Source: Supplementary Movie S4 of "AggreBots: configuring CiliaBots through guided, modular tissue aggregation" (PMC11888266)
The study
The authors grow small spheroids from human airway basal stem cells, join them in chosen arrangements while immature, and let them mature for 21-28 days into tissues with motile cilia on the outside ("AggreBots"). They test how tissue shape and the placement of active cilia relate to motility.

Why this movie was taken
It is part of the motility description of AggreBots built from different numbers of spheroids. This one is made from four spheroids (CBB4, the "diamond" design, 2000 cells in total), apparently all from non-diseased donor cells. It is free in medium in a flat-bottom well, under transmitted light without fluorescence. Left: the recording. Right: the same recording with a computed overlay. The line traces the centroid's path; the green crosses are the tissue's major and minor axes, drawn every 30 s of recording. Green denotes motile cilia, not a stain. The original recording was at 5 frames per second; the playback speed of this file is not stated, and no clock or scale bar is visible in the supplied frames.

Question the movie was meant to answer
How do the position and orientation of a four-spheroid AggreBot change over time on a flat surface?

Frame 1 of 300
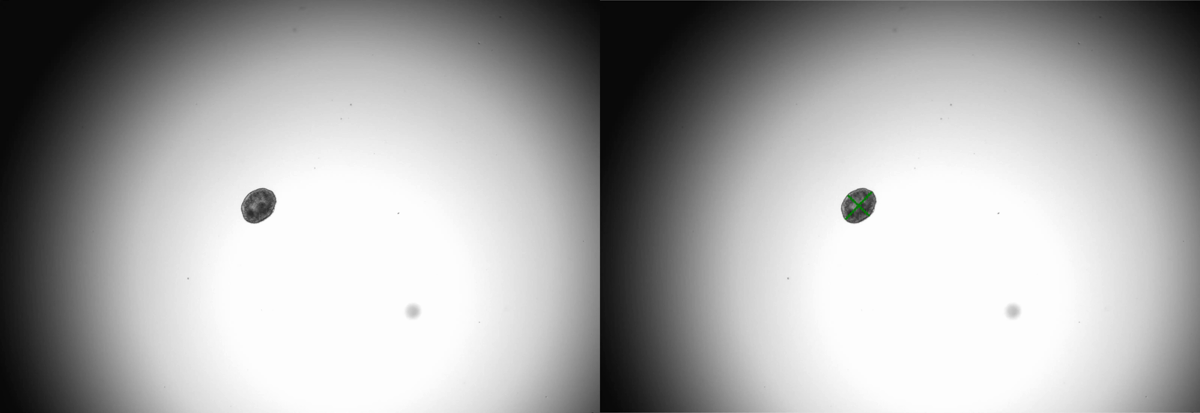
The AggreBot is a small piece of living human airway epithelium built from four joined spheroids, about 2000 seeded cells in all. In airway cultures like this, basal stem cells divide and differentiate, and some become multiciliated cells, each carrying scores to hundreds of motile cilia on its apical face. Here that face points outward into the medium. Axonemal dyneins burn ATP to bend each cilium through an asymmetric power and recovery stroke, which in the airway moves mucus. On a free tissue, the same strokes push the tissue itself. At this scale viscosity overwhelms inertia, so the body moves only while the cilia drive it, and its path reflects the summed force and torque of all ciliary patches, modified by drag near the well floor. The recording tests whether that sum gives travel, rotation or both.

At the start, the four spheroids have merged into one compact, smooth-edged ellipsoid, its long axis roughly a quarter longer than its short one. No seams or lobes mark the original diamond, suggesting that the cells rearranged and rounded up after fusion. Mottled density inside probably reflects uneven thickness or internal cavities. Cilia are not resolved and no path has accumulated, so ciliary activity cannot yet be judged; the axes supply the reference orientation.

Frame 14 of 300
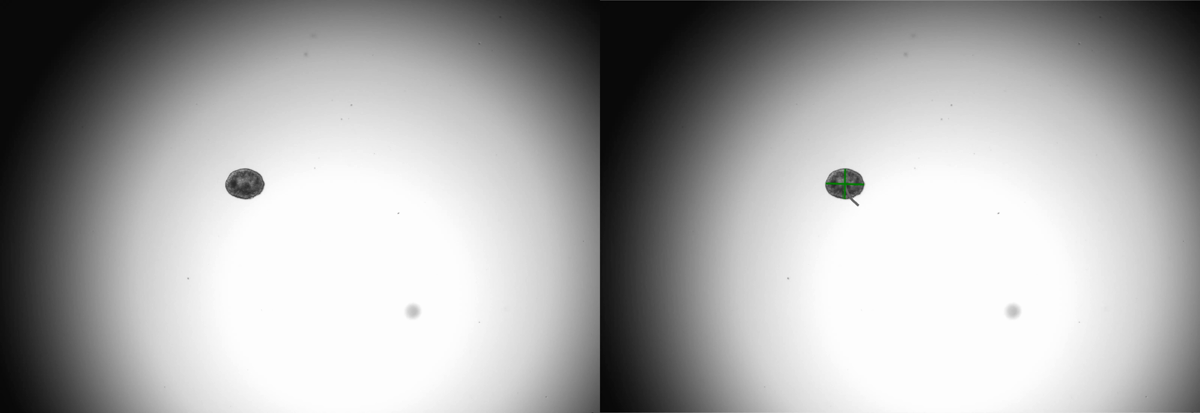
The AggreBot is now both travelling and turning, so its cilia are very probably beating with a net force and a net torque. It has moved about two-thirds of its own length at a fairly even pace while rotating clockwise by roughly 45°. Its internal dark patches turn with the outline and its proportions hardly change, so the tissue is turning as a rigid body in the plane of the floor rather than changing shape or tumbling.

The heading bends clockwise by about the same 45°, and the long axis stays roughly 80° from travel, nearly broadside. That is expected if the stronger or better-aligned ciliary patches are fixed in the epithelium, so that their thrust turns with it. Simple bulk drift is unlikely: sharply focused specks stay almost put, while two blurred specks, outside the tissue's focal plane, drift almost opposite to it at a similar speed. Their parallel courses pass to one side of the tissue, so they probably report a current higher in the medium rather than inflow drawn by its cilia. Which patches supply the thrust cannot be told, because individual cilia are unresolved.

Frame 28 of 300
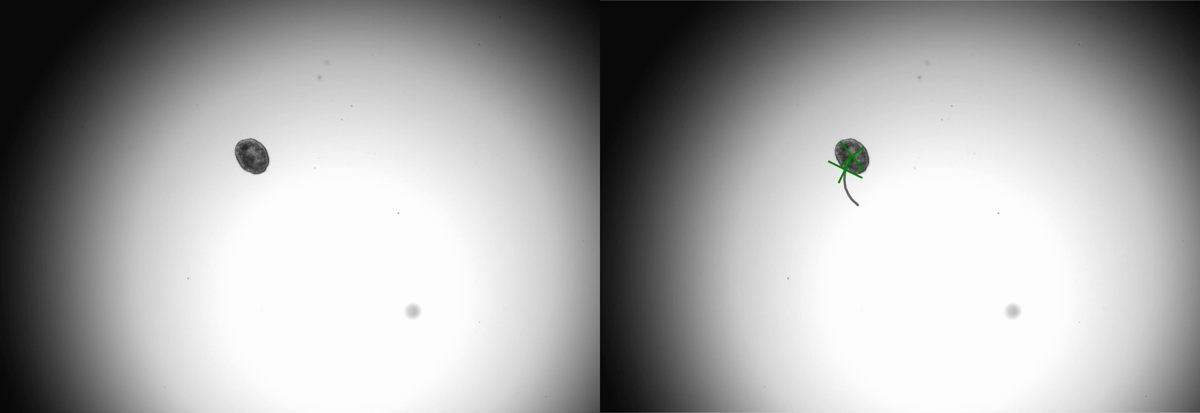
The AggreBot's cilia keep supplying a steady net force and torque, so the tissue is starting to trace an arc. It advances another 0.7 or so of its length at an even pace and rotates clockwise by about 50°, carrying its dark internal patches with it. Its heading swings by nearly the same amount and stays roughly broadside, about 80° from the long axis. That strengthens the idea that the thrust imbalance is fixed in the epithelium, because body and propulsion direction turn together; a near-constant ciliary output would give such a curve. If the cross left behind marks the first 30 s, the tissue turned about 70° in that time, roughly 2.4° per second.

Two blurred specks still travel in parallel, largely against the AggreBot's motion and to one side of it. They are slowly coming into focus, so they are probably sinking through a background current toward the floor. Drift of this kind cannot explain the tissue's travel, although the flow at the tissue's own level is not yet known.

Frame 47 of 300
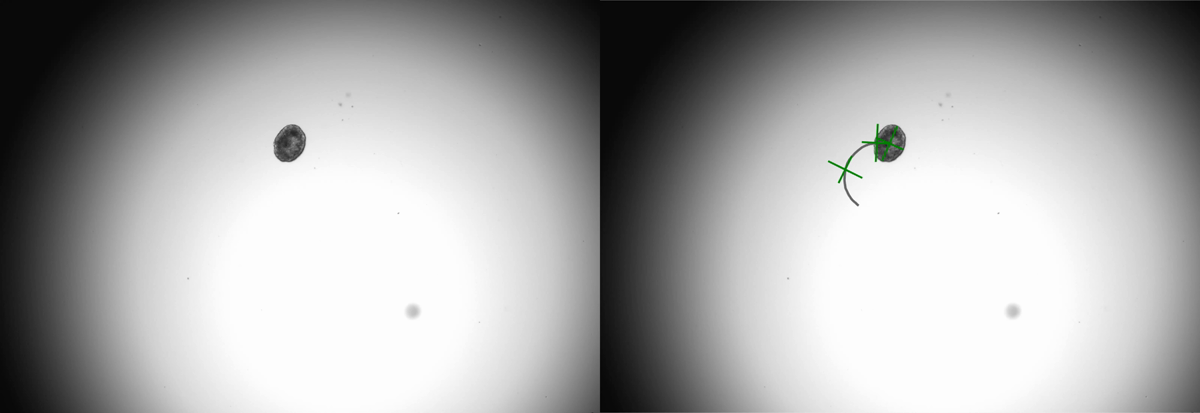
The AggreBot's cilia are holding their output steady, so the first bend has grown into a true arc. The tissue travels about one more body length at an unchanged pace and rotates another 60–65° clockwise, while its heading swings by the same amount. A second 30 s cross now allows a direct comparison: the axes turned about 67° between marks, or just over 2° per second, close to the earlier estimate. The arc's radius is about one body length, as expected if unequal ciliary patches act as a lasting off-centre thrust.

The long axis stays just under 80° from travel, so body and heading have been locked together from the start, which is what thrust anchored in the epithelium predicts. The floating specks keep a nearly straight, even course as the AggreBot approaches, which favours convection over ciliary inflow. Because the tissue's speed stays even whether it moves against or across that drift, self-propulsion probably dominates.

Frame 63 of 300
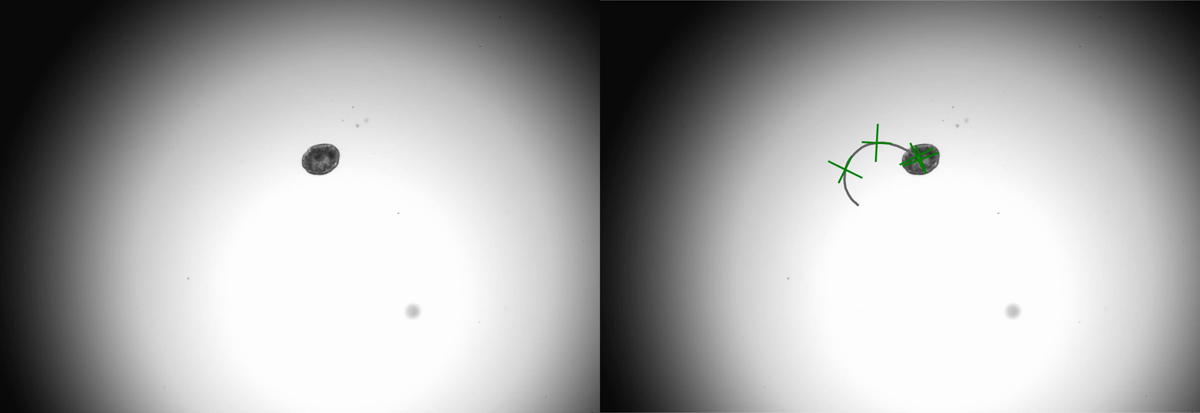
The AggreBot's cilia are still producing a steady net force, but its rotation and path are now coming apart. The tissue travels almost another body length at about the same pace and turns clockwise by a further 45–50°, slightly slower than before, its outline and dark internal patches again rotating as one body. Its heading swings only about 25–30°, so the path flattens, and the long axis, earlier nearly broadside to travel, now lies roughly 60° from it.

This weakens the earlier idea that thrust direction is simply fixed in the epithelium. Possible additions are a background current, uneven contact with the floor, or ciliary patches whose balance shifts; this view cannot separate them. A current is plausible: two floating specks are drifting roughly the way the tissue now heads. Yet the AggreBot gains little speed from moving with that drift, and two sharply focused specks ahead of it barely creep, so flow is probably much weaker near the floor and self-propulsion still dominates.

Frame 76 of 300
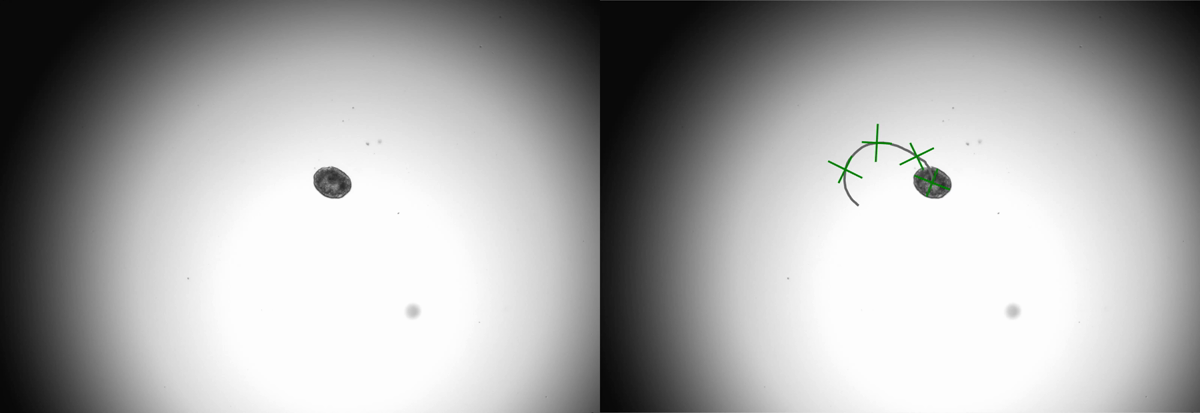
The AggreBot's cilia are still delivering a lasting torque, and its path is bending again with its body. The tissue turns clockwise by about 40° while its heading swings by roughly 50°, so the heading catches up and the long axis returns from about 60° to about 70° from travel. This partly restores the idea that thrust is anchored in the epithelium and makes the flattening noted earlier look like a passing disturbance, with uneven floor contact or flow as possible causes. The axes left at the third mark turned a little over 60° from the second, again about 2° per second.

The tissue advances about 0.7 of its length at nearly its usual pace. Two floating specks now move almost in parallel at only slightly lower speed, so this stretch alone would not prove self-propulsion. They keep a straight course while the AggreBot curves, however, and its similar pace against this drift earlier still favours cilia as the main drive.

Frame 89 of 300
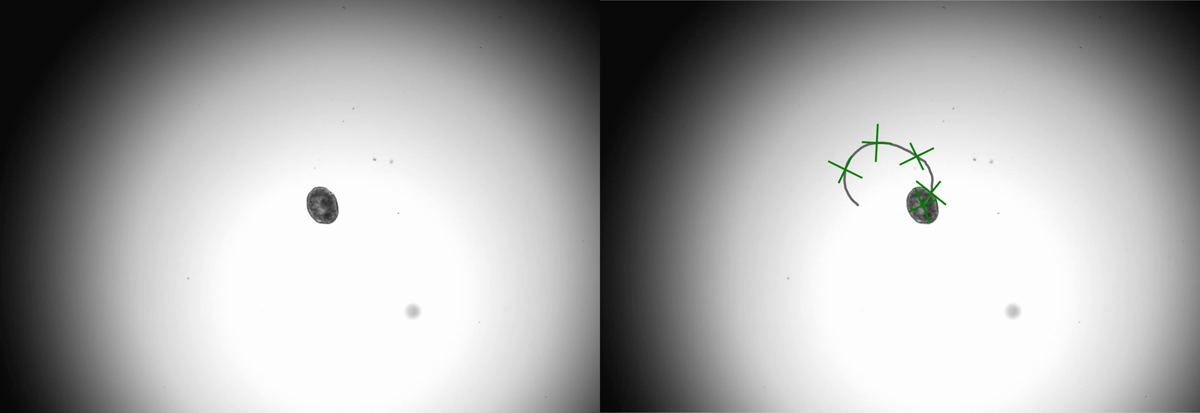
The AggreBot's cilia keep producing a net thrust and torque, and the path is again a tight, regular curve. The tissue advances about 0.65 of its length, roughly a tenth slower than on the flattened stretch, and turns clockwise by about 45° while its heading swings by the same amount. The long axis stays near 70° to travel, so body and heading are locked again. Thrust anchored in the epithelium therefore looks like the main rule, and the flattening like a brief exception. The axes at the fourth mark turned a little over 60° from the third, so rotation has stayed near 2° per second.

The arc's radius, about 0.8 of a body length, is slightly tighter than the first bend, as lasting unequal ciliary patches would allow if speed falls while turning does not. The case for self-propulsion strengthens too: the AggreBot curves away from the two drifting specks, whose courses differ from its own by about 50°. Those specks now separate, the blurrier one moving faster and the sharper one slowing, so the drift probably weakens toward the floor.

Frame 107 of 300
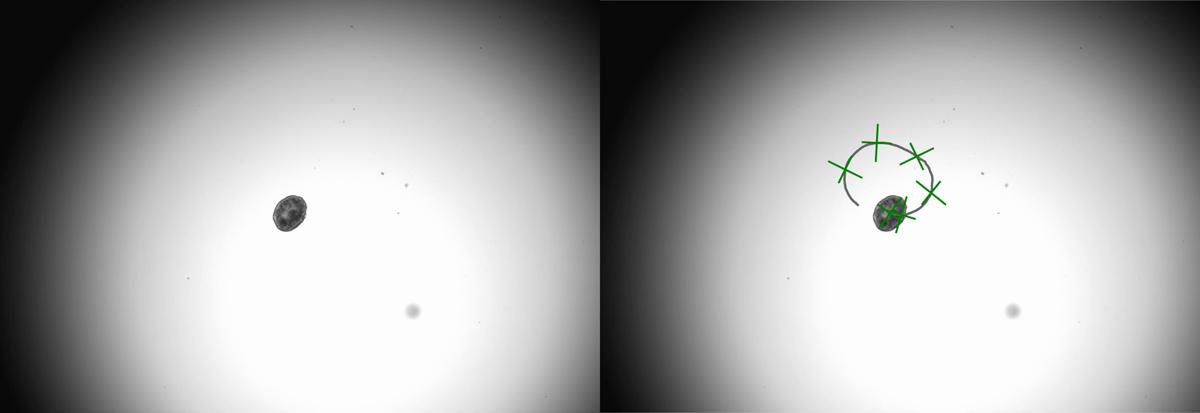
The AggreBot's ciliary thrust and torque have now held long enough to carry its body through almost one full turn, bringing its path back toward the start in a nearly closed loop. The tissue advances about 0.85 of its length at a steady pace, turning clockwise by about 60° while its heading swings by about the same. Its long axis stays 70–75° from travel, further supporting thrust anchored in the epithelium. The fifth mark shows about 70° of turning in 30 s, so the torque has not weakened. The loop is roughly two body lengths across but somewhat flattened, so thrust and drag are not perfectly constant around it.

The two drifting specks move a little more than 100° away from the AggreBot's heading, and the sharper one slows strongly while the tissue keeps its pace. That speck is probably settling into slower fluid next to the floor, the level where the tissue moves. This is strong evidence for propulsion by cilia, although the flow right beside the tissue remains unmeasured.

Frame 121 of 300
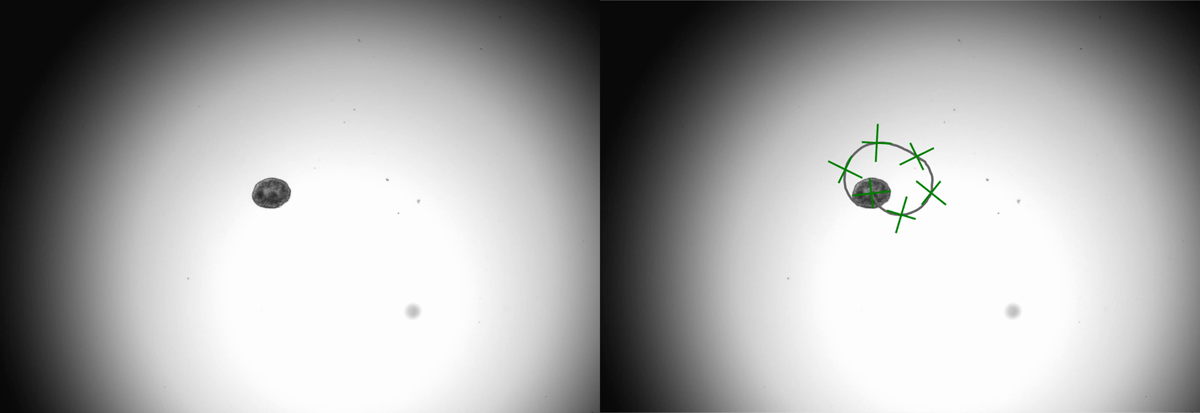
The AggreBot's cilia have now carried its body past one full turn, and the same thrust and torque are starting a second lap. The tissue advances about 0.7 of its length at the usual pace and rotates clockwise by just under 50°, with its heading swinging by the same amount. The long axis stays 75–80° from travel, the nearly broadside posture it had at the start of the first lap, so the lock between body and thrust repeats with body orientation. The sixth mark adds about 65° in 30 s, so the torque is still nearly constant.

The second lap does not retrace the first: the tissue passes nearly half a length inside its starting path. Even perfectly fixed thrust would miss closure if a weak current or uneven floor drag shifted the body, and the offset is broadly toward where the specks drift. Those specks now move almost directly opposite to the AggreBot, which keeps its pace against them, further supporting cilia as the main drive.

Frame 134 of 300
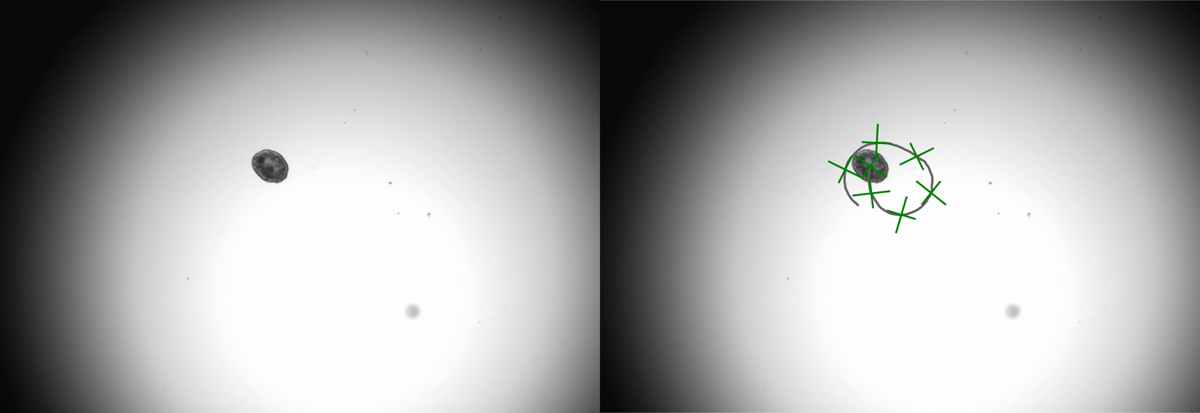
The AggreBot's cilia carry it into a second lap with the same thrust and torque, and this lap tests how far the swimming pattern is fixed in the tissue. It advances another 0.7 of its length at an even pace and turns clockwise by about 43°, its dark internal patches turning with it, while its heading swings by about 38°. When it heads in roughly the direction it had at the first mark, its long axis also lies close to the same angle as then. This repeat, one body turn later, favours thrust anchored in the epithelium over chance floor contact. The first full turn took about 163 s.

The path lies 0.5–0.6 of a length inside the first lap. A weak current could add such a shift: three floating specks at different places drift broadly toward that side, though one has almost stopped as it came into focus near the floor. Uneven floor drag could do the same. The tissue travels largely against these specks without slowing, so cilia probably remain the main drive.

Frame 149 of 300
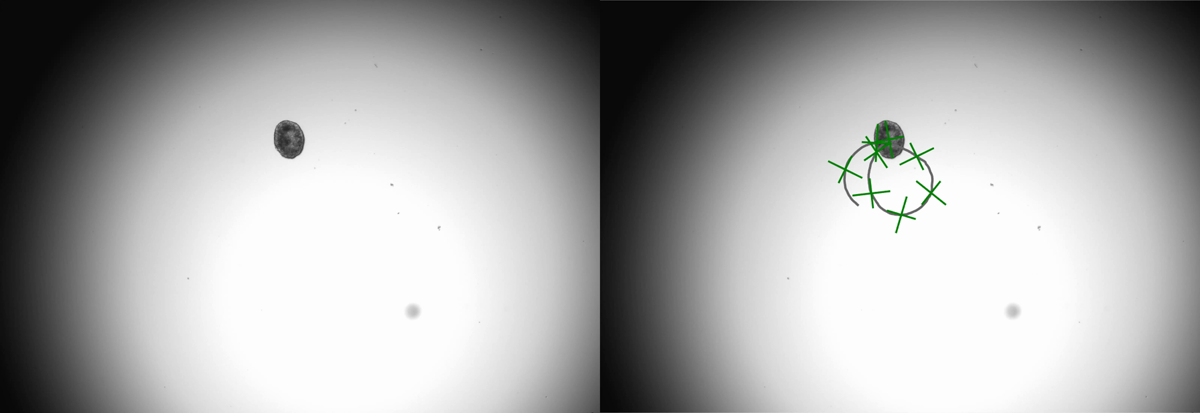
The AggreBot's cilia keep their thrust and torque on the second lap, so body and path go on curving together. The tissue advances about 0.85 of its length at a slightly faster pace than at the start of this lap and turns clockwise by roughly 45°, with its dark patches turning along, while its heading swings by about 40°. The long axis goes from about 72° to about 67° from travel, so the lock is close but not exact. The seventh mark adds a little over 60° in 30 s.

The second lap now crosses the first and lies just outside it, so the circle is displaced rather than shrinking, as expected if the ciliary imbalance is unchanged. A weak current is a poor explanation for this part of the shift: two well-separated specks drift in parallel toward the inside of the loop, and a third has nearly stopped near the floor. Uneven floor drag or slightly varying ciliary thrust probably contributes. The moving specks go at about half the tissue's speed, first largely against it and then across it, again favouring propulsion by cilia.

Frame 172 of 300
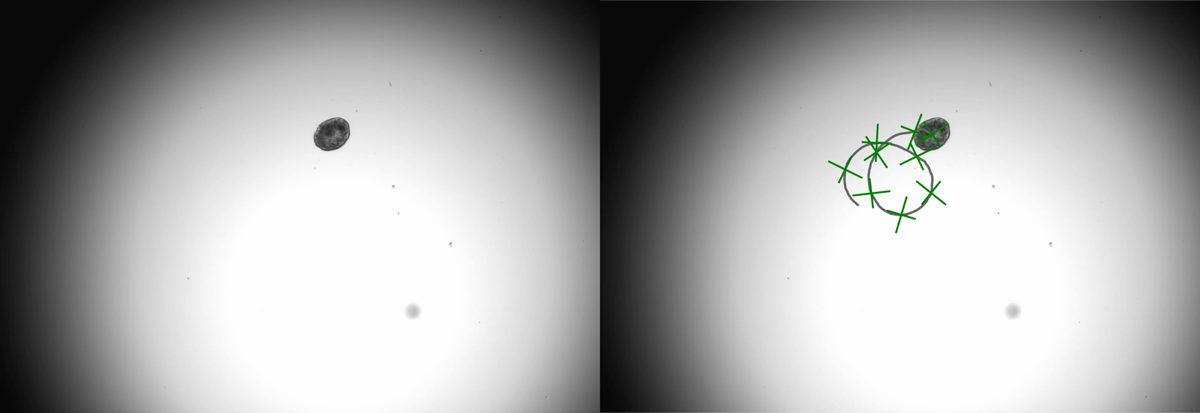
The AggreBot briefly falters and recovers its turning. At first it travels quickly and turns steadily; then, partway through, its pace drops abruptly by about a quarter and its rotation falls to roughly half for several seconds. Turning next rebounds above its usual rate while travel stays slow. Over the stretch it covers about 1.15 lengths and rotates clockwise by just under 70°, and the eighth mark gives slightly less than 2° per second. Loss of force and torque together, followed by a surge in turning, looks more like a brief snag on the floor and release than ciliary fatigue, though no obstacle is visible at its edge and a passing fall in beating remains possible.

The heading stalls and then bends sharply, with the long axis dropping to about 55° from travel and returning to about 70°. This resembles the first-lap flattening but comes some 30–40° earlier in the body's turn, so a cause tied to orientation is only possible.

The second lap now runs about 0.7 of a length outside the first. Two drifting specks keep their courses and show no matching sudden drop in speed, so neither a surge of current nor uneven recording explains the slowing.

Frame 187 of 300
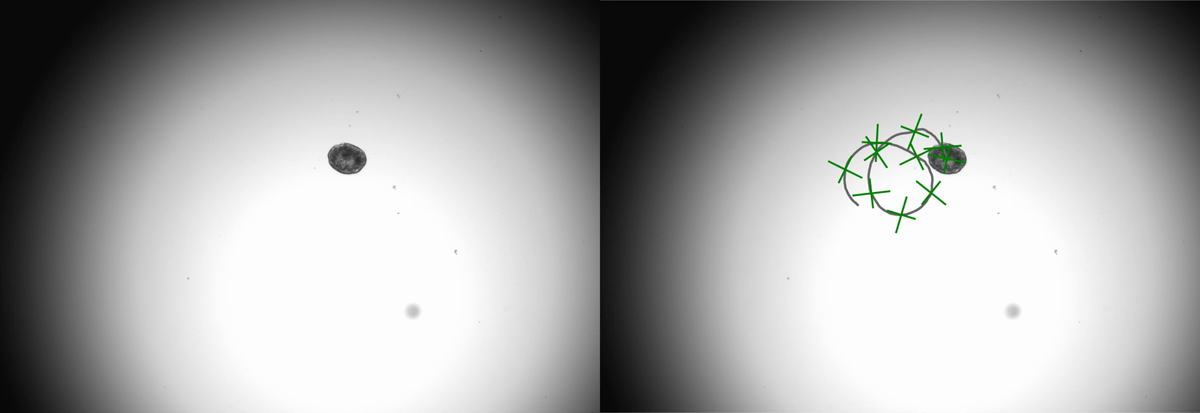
The AggreBot's cilia are again driving it at the pace it had at this stage of the first lap, so the slowing on the previous stretch was temporary and not progressive fatigue. The tissue covers about 0.75 of its length and turns clockwise by about 45°, with its dark patches turning along. A ninth mark adds a little over 60° in 30 s, so net torque has recovered. That fits a passing snag or change in floor drag better than a lasting loss of ciliary beating.

Its heading swings about 40°, and the long axis stays about 67–71° from travel, so the lock between body and thrust is restored. The second lap now lies about half a length outside the first, and the gap has begun to narrow.

Two drifting specks move almost parallel to the tissue, at half its speed or less, so a following current could help here. Near the floor, however, specks only creep. One the tissue partly covered reappears beside it, shifted along the tissue's path by about a twentieth of a body length, so it is loosely settled and was probably moved by the tissue or the flow around it.

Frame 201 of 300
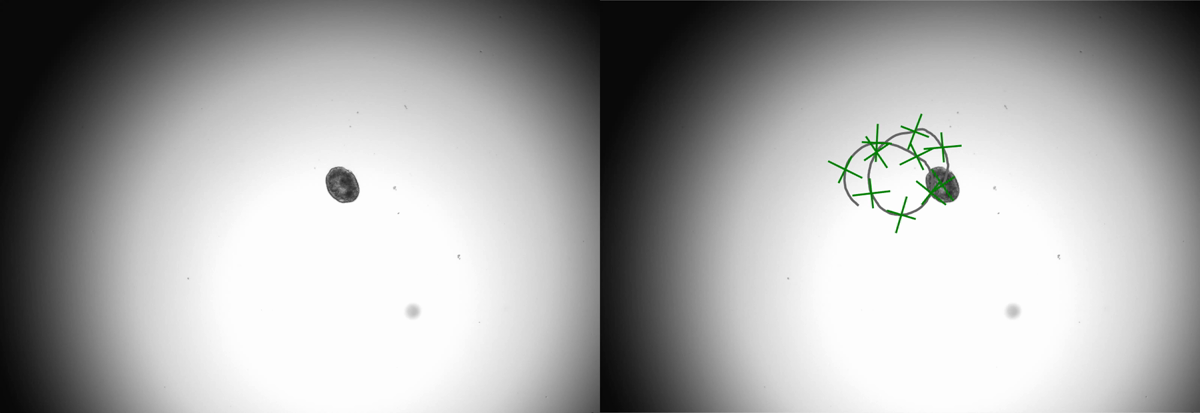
The AggreBot's cilia hold the same net thrust and torque, and a helping current now looks even less important. The tissue covers about 0.7 of its length at an even pace and turns clockwise by roughly 43°, carrying its dark patches with it. The faster drifting speck moves at about half the tissue's speed, and the AggreBot steadily curves away from it without slowing. A second speck, sharply in focus, has slowed to about a fifth of the tissue's speed, and others near the floor only creep, so the drift weakens toward the floor and is too slow there to explain the travel.

The heading swings by about 45°, leaving the long axis just under 70° from travel, so body and thrust stay locked.

The second lap, recently about half a length outside the first, has closed to roughly a quarter. A displaced circle of similar size would converge like this, so the ciliary imbalance that sets the turn is probably little changed; what displaced the circle remains unresolved.

